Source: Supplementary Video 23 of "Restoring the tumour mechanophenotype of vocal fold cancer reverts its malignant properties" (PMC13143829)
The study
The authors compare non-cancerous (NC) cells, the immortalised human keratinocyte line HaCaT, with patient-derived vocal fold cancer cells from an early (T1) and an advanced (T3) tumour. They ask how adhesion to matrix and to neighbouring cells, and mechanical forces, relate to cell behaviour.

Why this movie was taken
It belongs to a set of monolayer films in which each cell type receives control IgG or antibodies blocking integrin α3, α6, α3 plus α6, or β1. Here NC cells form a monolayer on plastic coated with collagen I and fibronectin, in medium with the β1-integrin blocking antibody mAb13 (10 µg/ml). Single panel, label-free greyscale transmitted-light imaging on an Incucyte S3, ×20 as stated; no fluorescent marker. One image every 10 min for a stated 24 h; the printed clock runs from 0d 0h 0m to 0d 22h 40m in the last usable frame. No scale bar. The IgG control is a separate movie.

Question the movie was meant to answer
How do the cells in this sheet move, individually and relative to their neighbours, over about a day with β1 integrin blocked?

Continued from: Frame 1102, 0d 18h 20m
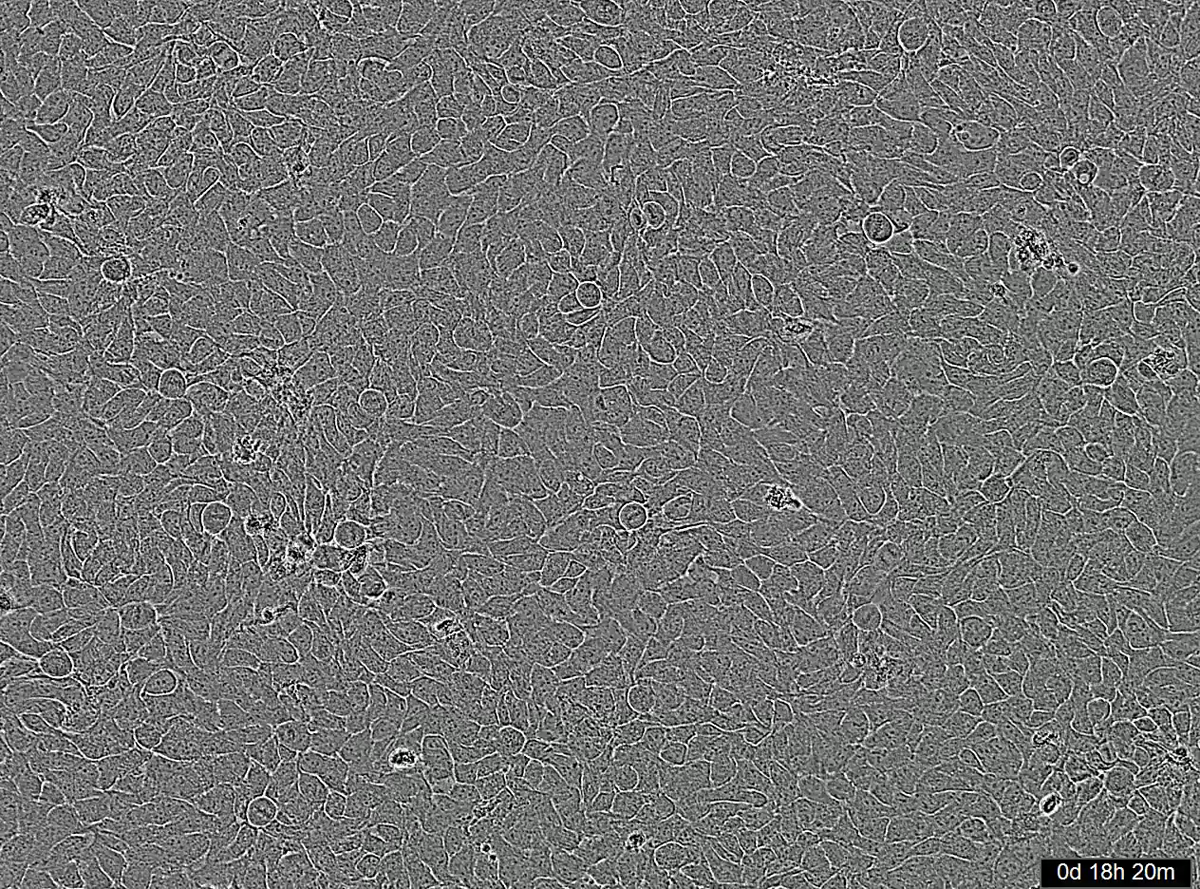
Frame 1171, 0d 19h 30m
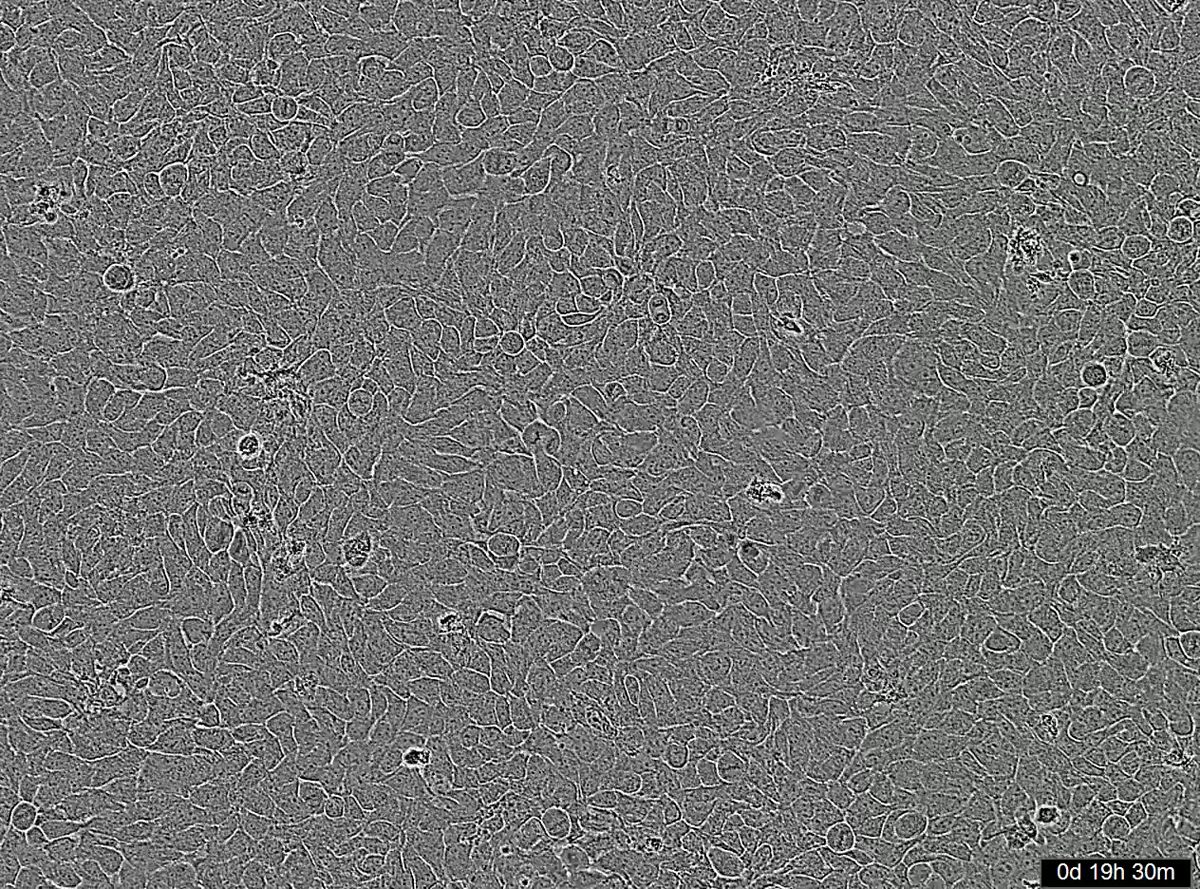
The crowd around the left-of-centre dead bodies resolves into mostly living cells and one likely casualty. From 18h 30m the smooth round neighbours flatten and the radiating edges slacken, so much of that convergence was probably transient contraction around mitosis. One dark, granular body stays rounded and becomes separate, as a dying cell would; extrusion remains possible but unproven. Just above, the fragmented cell condenses by 19h 10m into a compact, bright-rimmed body, like earlier deaths here.

To the left, the round cell divides by about 18h 40m, but its daughters stay sharply outlined and look elongated at 19h 30m. Their slower respreading could reflect crowding or weaker adhesion. Nearer the centre, a cell loses its round outline by 18h 50m and a thin, smooth patch appears beside it, still incompletely covered by textured cells.

Two other cells stay round throughout: the upper-left one, and one near the right edge that darkens and has been round since at least 18h 0m. Granular patches new at the lower left and right edge could be local death or landed debris. Living cells hardly move, again without sheet-wide flow.

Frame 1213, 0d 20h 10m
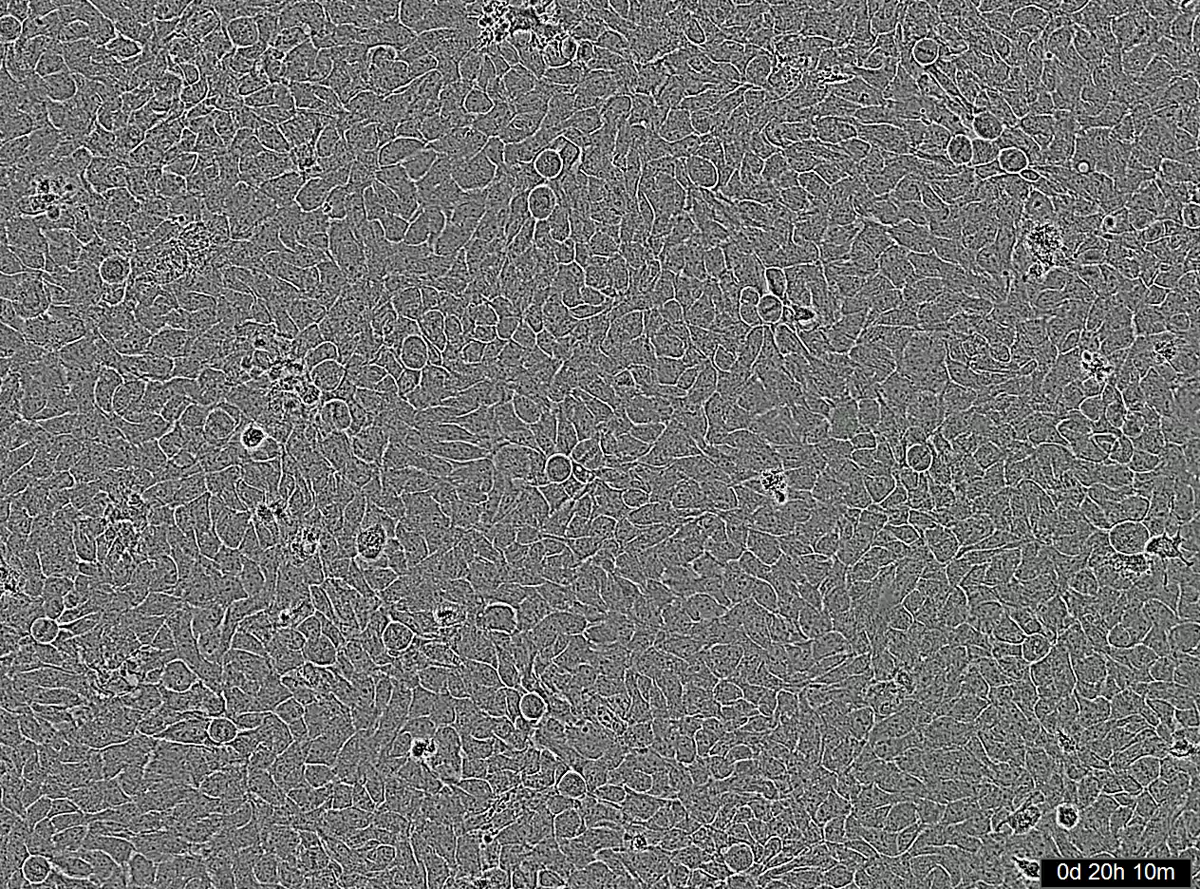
The sheet combines another abrupt death with a fresh wave of rounding, and neighbours remain connected through both. Near the right edge, the dark cell that had been round for about two hours stays intact until 19h 50m, then becomes a granular, fragmented cluster by 20h 0m. This is a third death after long rounding without visible division; apoptotic blebbing fits the final speed, and the two rounded cells below it largely flatten by 20h 10m without leaving a hole.

To the upper right, several cells round up by 19h 50m with taut processes stretched between them. Near the centre, rounded cells likewise acquire radiating neighbours, and one beside the loose dark sliver shows a probable metaphase plate next to a small opening at 20h 10m. Mitotic contraction is therefore probably still transmitted through junctions, with retraction fibres also possible, after 20 hours in mAb13.

The granular patch at the top edge appears within 10 min, so drifting debris is as likely as local death. The upper-left round cell remains undivided but loses its dark rim. The whole field jumps together at 20h 10m, a stage movement; apart from that cells barely move.

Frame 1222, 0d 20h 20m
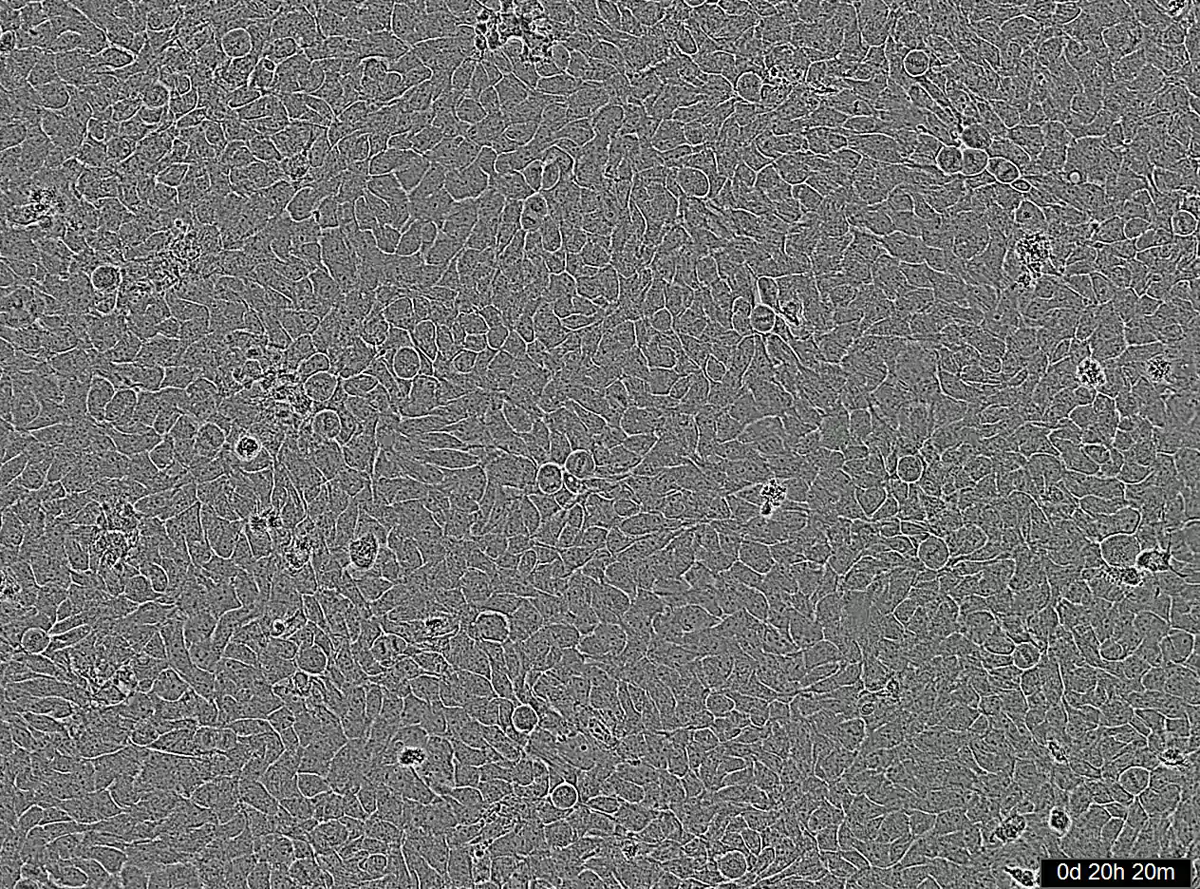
The wave of mitotic rounding is spreading through the sheet, with neighbours still attached to the contracting cells. In the upper-right group, a cell wedged between two rounded ones becomes round itself within 10 min. Its right-hand neighbour lengthens into an oval with what look like two parallel chromosome bands, so it has probably entered anaphase. Right of centre, below a cell that was already round, a polygonal cell rounds up and thin neighbours now radiate from it, as expected if cortical contraction pulls through junctions or retraction fibres in mAb13.

Beside the loose dark sliver, the plate-bearing cell is still in metaphase with taut strands around it, and no large gap has opened. In the lower left, a round cell with radiating neighbours loses its outline; division or respreading is likely, but daughters cannot be resolved.

The upper-left round cell remains undivided and its rim is dark again. Almost the whole field shifts together by a similar amount, which fits stage movement, not sheet-wide flow.

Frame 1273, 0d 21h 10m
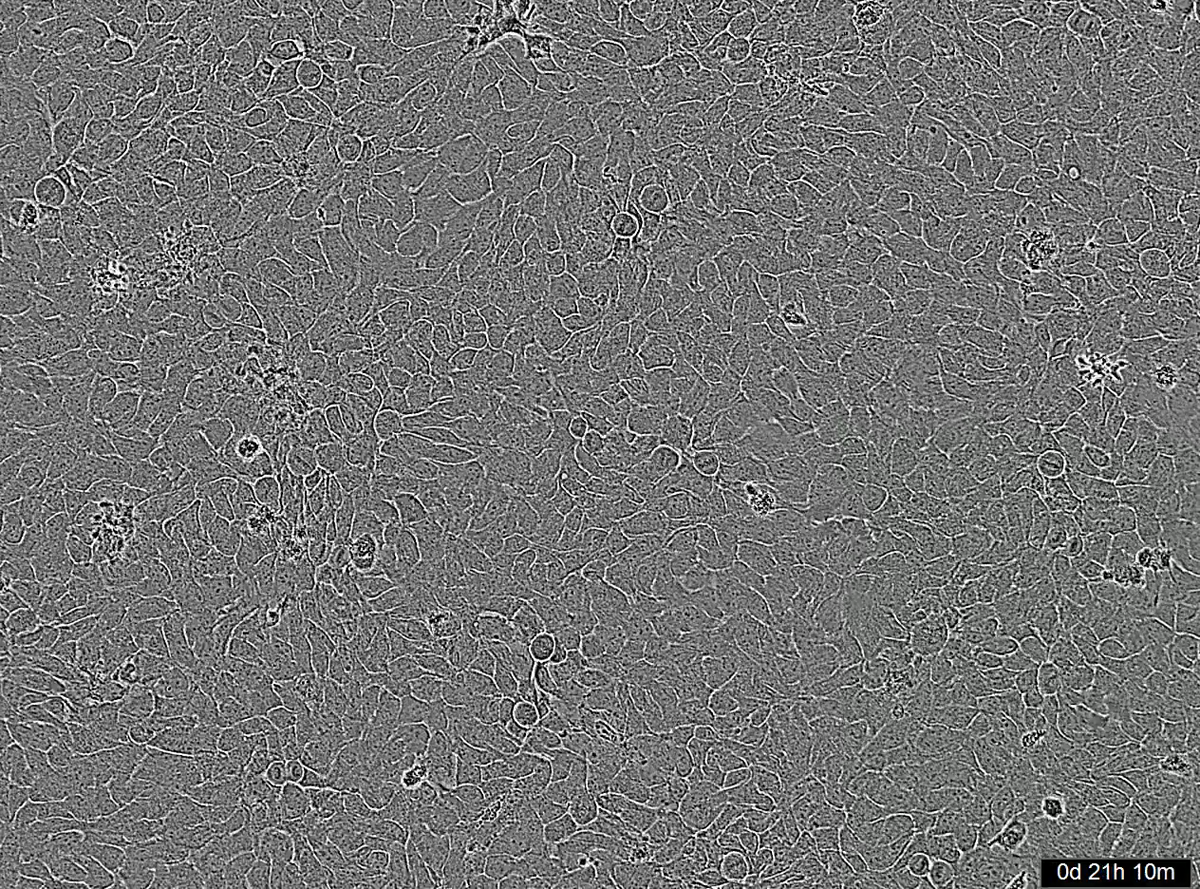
The upper-left round cell has now died, the fourth clear case of prolonged rounding ending in fragmentation. Round since about 15h 10m, it is still smooth at 20h 30m after more than five hours without dividing, granular by 20h 40m and a bright, fragmented cluster by 21h 10m. Stalled mitosis followed by apoptosis is likely, though weak attachment could also explain the rounding; no hole opens beneath it.

The mitotic wave settles in one place as it begins in others. The upper-right group and the plate-bearing cell beside the dark sliver have flattened into the sheet by about 20h 50m. Meanwhile, from 20h 40m to 21h 0m, taut cell edges line up from the centre past the central dead cluster, with smooth, thin areas alongside; by 21h 10m that line has partly slackened while two round cells remain linked within it. Contraction probably pulls across several cells through junctions in mAb13. New round cells appear in the upper centre, and a taut strand joins two round cells below centre, the lower of them round since about 20h 20m. Apart from these local pulls the cells are almost stationary, again arguing against sheet-wide flow.

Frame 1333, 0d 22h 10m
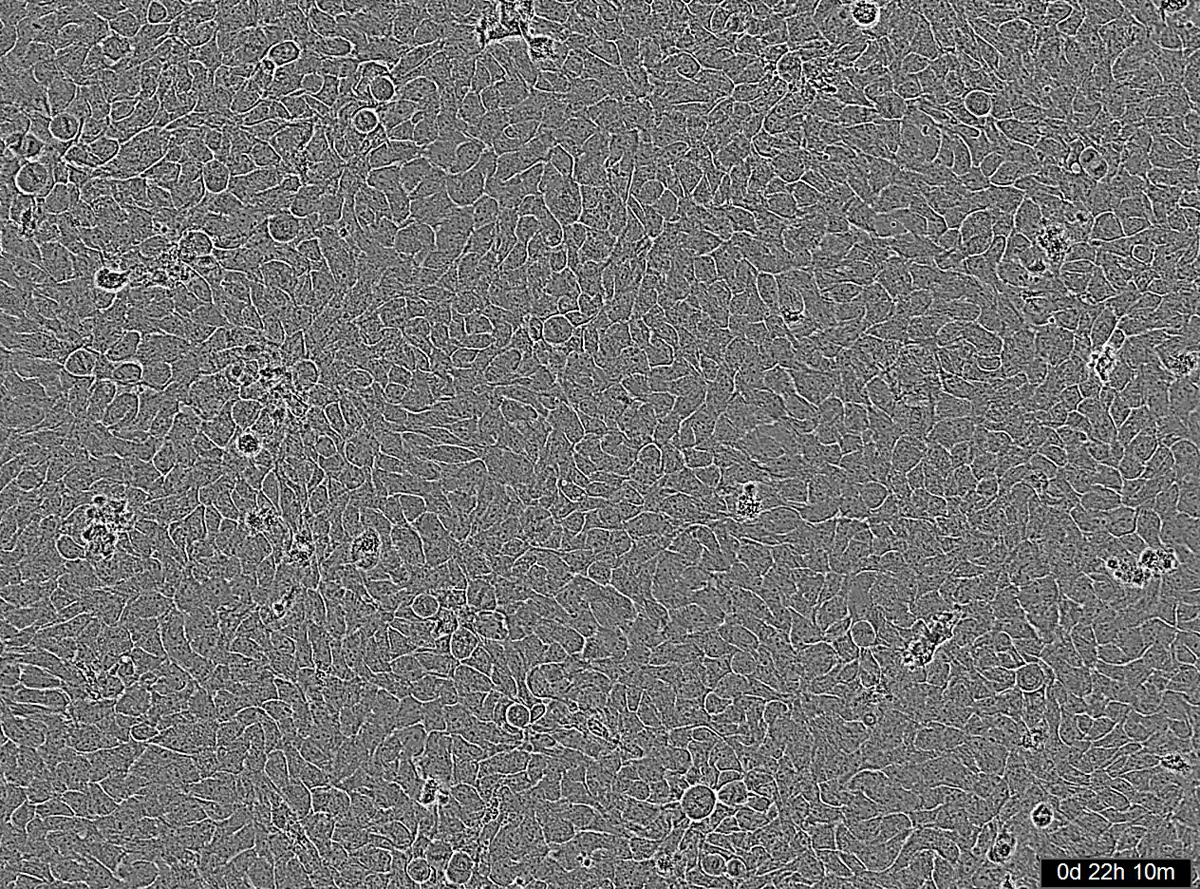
The sheet finishes several more divisions while the newest dead cells compact and another body appears. Near the right edge, a round cell becomes two small daughters at 21h 30m and has blended in by 21h 40m, so rapid respreading persists almost 22 hours into mAb13. The taut line near the central dead cluster goes slack as its linked round cells lose their outlines by about 22h 0m, consistent with transient mitotic contraction. Below centre, the upper of the two strand-linked cells flattens while the lower stays round, now for nearly two hours. By 22h 0m, a large rounded cell near the lower edge has neighbours radiating from it, so contraction is again probably pulling on attached cells.

At the lower right, granular material gathers beside stretched cells from 21h 20m and is a dense, elongated cluster by 21h 50m. Local death is likely, but aggregating debris could contribute. The recently fragmented bodies at the upper left and right edge shrink, possibly through condensation, shedding or engulfment, without leaving holes. Cells move less than a tenth of a cell diameter in the hour, so the sheet is close to static apart from rounding and respreading.

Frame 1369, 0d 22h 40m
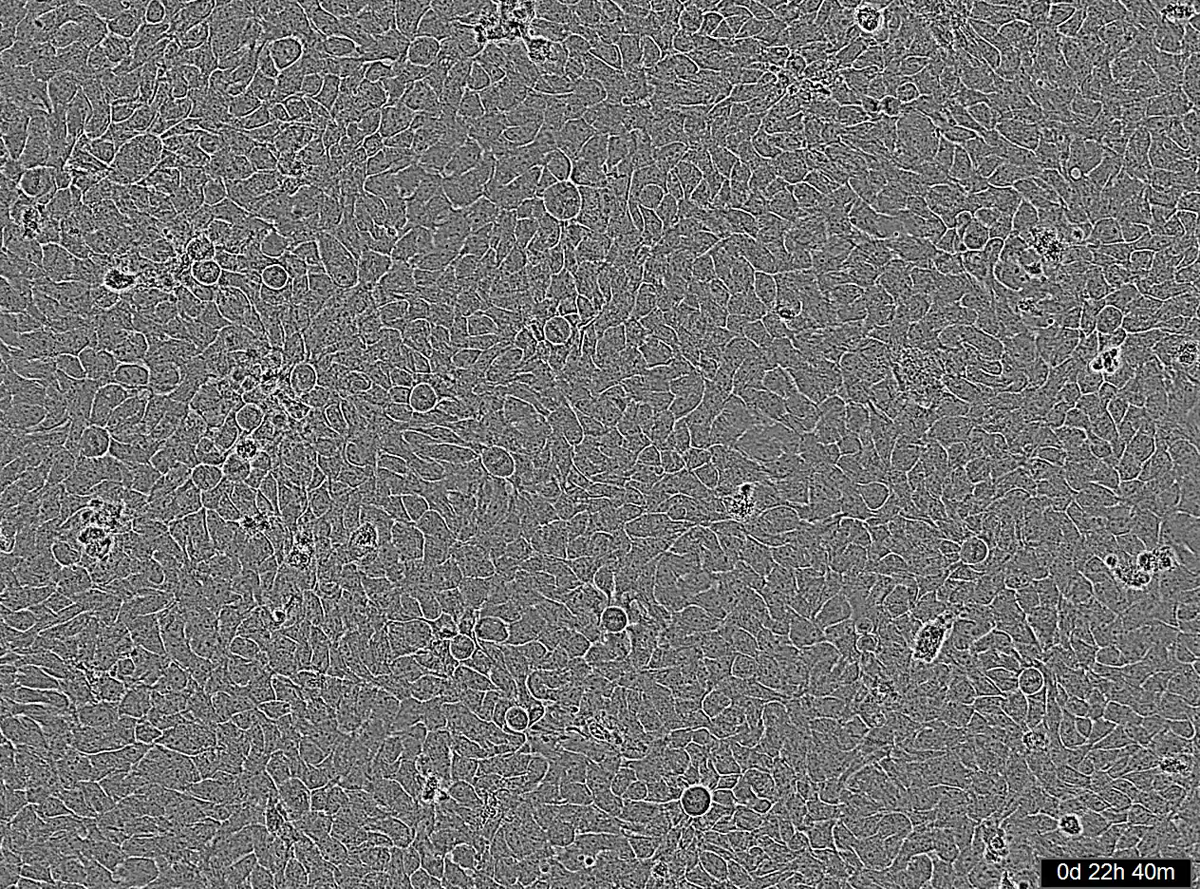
The sheet ends still proliferating and tightly joined, with a fresh wave of mitotic rounding after nearly 23 hours in mAb13. Around the left-of-centre dead bodies, several cells round up between 22h 20m and 22h 40m with thin edges drawn toward them, so crowding there is probably mitotic contraction again, although extrusion could add to it. To their left, a round cell shows a probable divided chromosome band at 22h 20m and has blended in by 22h 30m. Below centre, a flat cell rounds within about 20 min and stands on taut radiating processes, either retraction fibres or junctions pulling neighbours.

The large cell near the lower edge contracts into a smaller, darker sphere. The lower strand-linked cell remains undivided after more than two hours, so it is delayed and may follow the earlier cells that died after long rounding. The elongated lower-right cluster compacts, and one dead body nearby slides about a cell diameter. Hourly flow has fallen about fourfold since the start, and across the day cells end only about one cell diameter from where they began. The IgG sheet travels roughly seven to eight diameters in its film before it too slows, so β1 blockade goes with loss of long-range flow, although one field per condition cannot prove the cause.

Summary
HaCaT keratinocytes remain a joined, essentially confluent sheet for nearly 23 h in mAb13. Residual β1 function, αv integrins, α6β4 and cell junctions could all be sustaining it, but the movie cannot separate them.

The sheet starts with a weak shared drift (about 0.7 cell diameter by 2h 50m), loses any common direction by about 4 h, and then slows steadily, its hourly flow falling about fourfold by the end. Crowding through proliferation probably contributes.

Division drives much of the visible rearrangement. Cells round up, some with metaphase plates, and most completed divisions blend back within tens of minutes. When neighbours round together, small gaps open and are re-covered (4h 20m–5h 30m; 9h 0m–10h 0m; 11h 20m–12h 20m), by thin advancing lamellae in the clearest case and by respreading daughters. Radiating neighbours around round cells suggest tension carried through junctions, though retraction fibres could look similar.

Cells also die. Fragmentation follows rounding at about 14h 30m, 18h 20m, 20h 0m and 20h 40m without leaving lasting holes. Other granular bodies, such as those at 7h 40m and 7h 50m, appear abruptly and may be landed debris. They are scarce at 0h and numerous at 22h 40m, but they also accumulate in the IgG film.

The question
With β1 blocked, cells jostle locally and stay with their neighbours. Following the texture of the living sheet, the median net displacement over the day is about one cell diameter, with short-range, changing directions. In the IgG control film the whole field flows together, nearly parallel for the first several hours, and travels about seven to eight cell diameters before it also slows. Its flow builds and fades over hours and fans across the field, so stage drift is unlikely. In other work, HaCaT sheets show long-range coordinated migration when serum-starved cells are re-fed (PMC6131553), and FAK inhibition stops it (PMC9371707), so a need for integrin traction is plausible. Two cautions apply. The films with α3 or α3 plus α6 blocked also lack the large flow, so its loss is not special to β1. Each condition is one field, and other differences between wells could matter. Dead bodies mislead as tracers: the central one travels three to four cell diameters while the cells around it hardly follow. Individual cells were not segmented, so neighbour exchange remains unmeasured.

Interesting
First, four cells stay round without visible division and then fragment: near the right edge (at least seven hours, dead by 14h 30m), left of centre (about two and a half hours, 18h 20m), near the right edge again (about two hours, 20h 0m) and upper left (more than five hours, 20h 40m). Weakened adhesion may delay mitosis, or poorly attached cells may simply die. Death is fairly certain; its cause is not, and how often this happens with IgG was not reliably measured. Imaging H2B with a caspase reporter, in mAb13 and IgG, would distinguish these.

Second, one cell below the left-of-centre dead cluster shows a Y-shaped chromosome plate (11h 20m–11h 40m) and what look like three chromosome masses (11h 50m); granular remains appear at its site by 12h 30m. A tripolar division whose daughters die fits well, but one case cannot tie it to β1 blockade. Scoring spindle poles in both conditions would test this.

Third, coordinated flow is present with IgG and absent with blocking antibody. Less traction, or poorer alignment between neighbours, could explain it. Confidence is moderate for the difference and low for the mechanism. Traction-force imaging with nuclear tracking in replicate wells, with antibody washout, would separate the two.

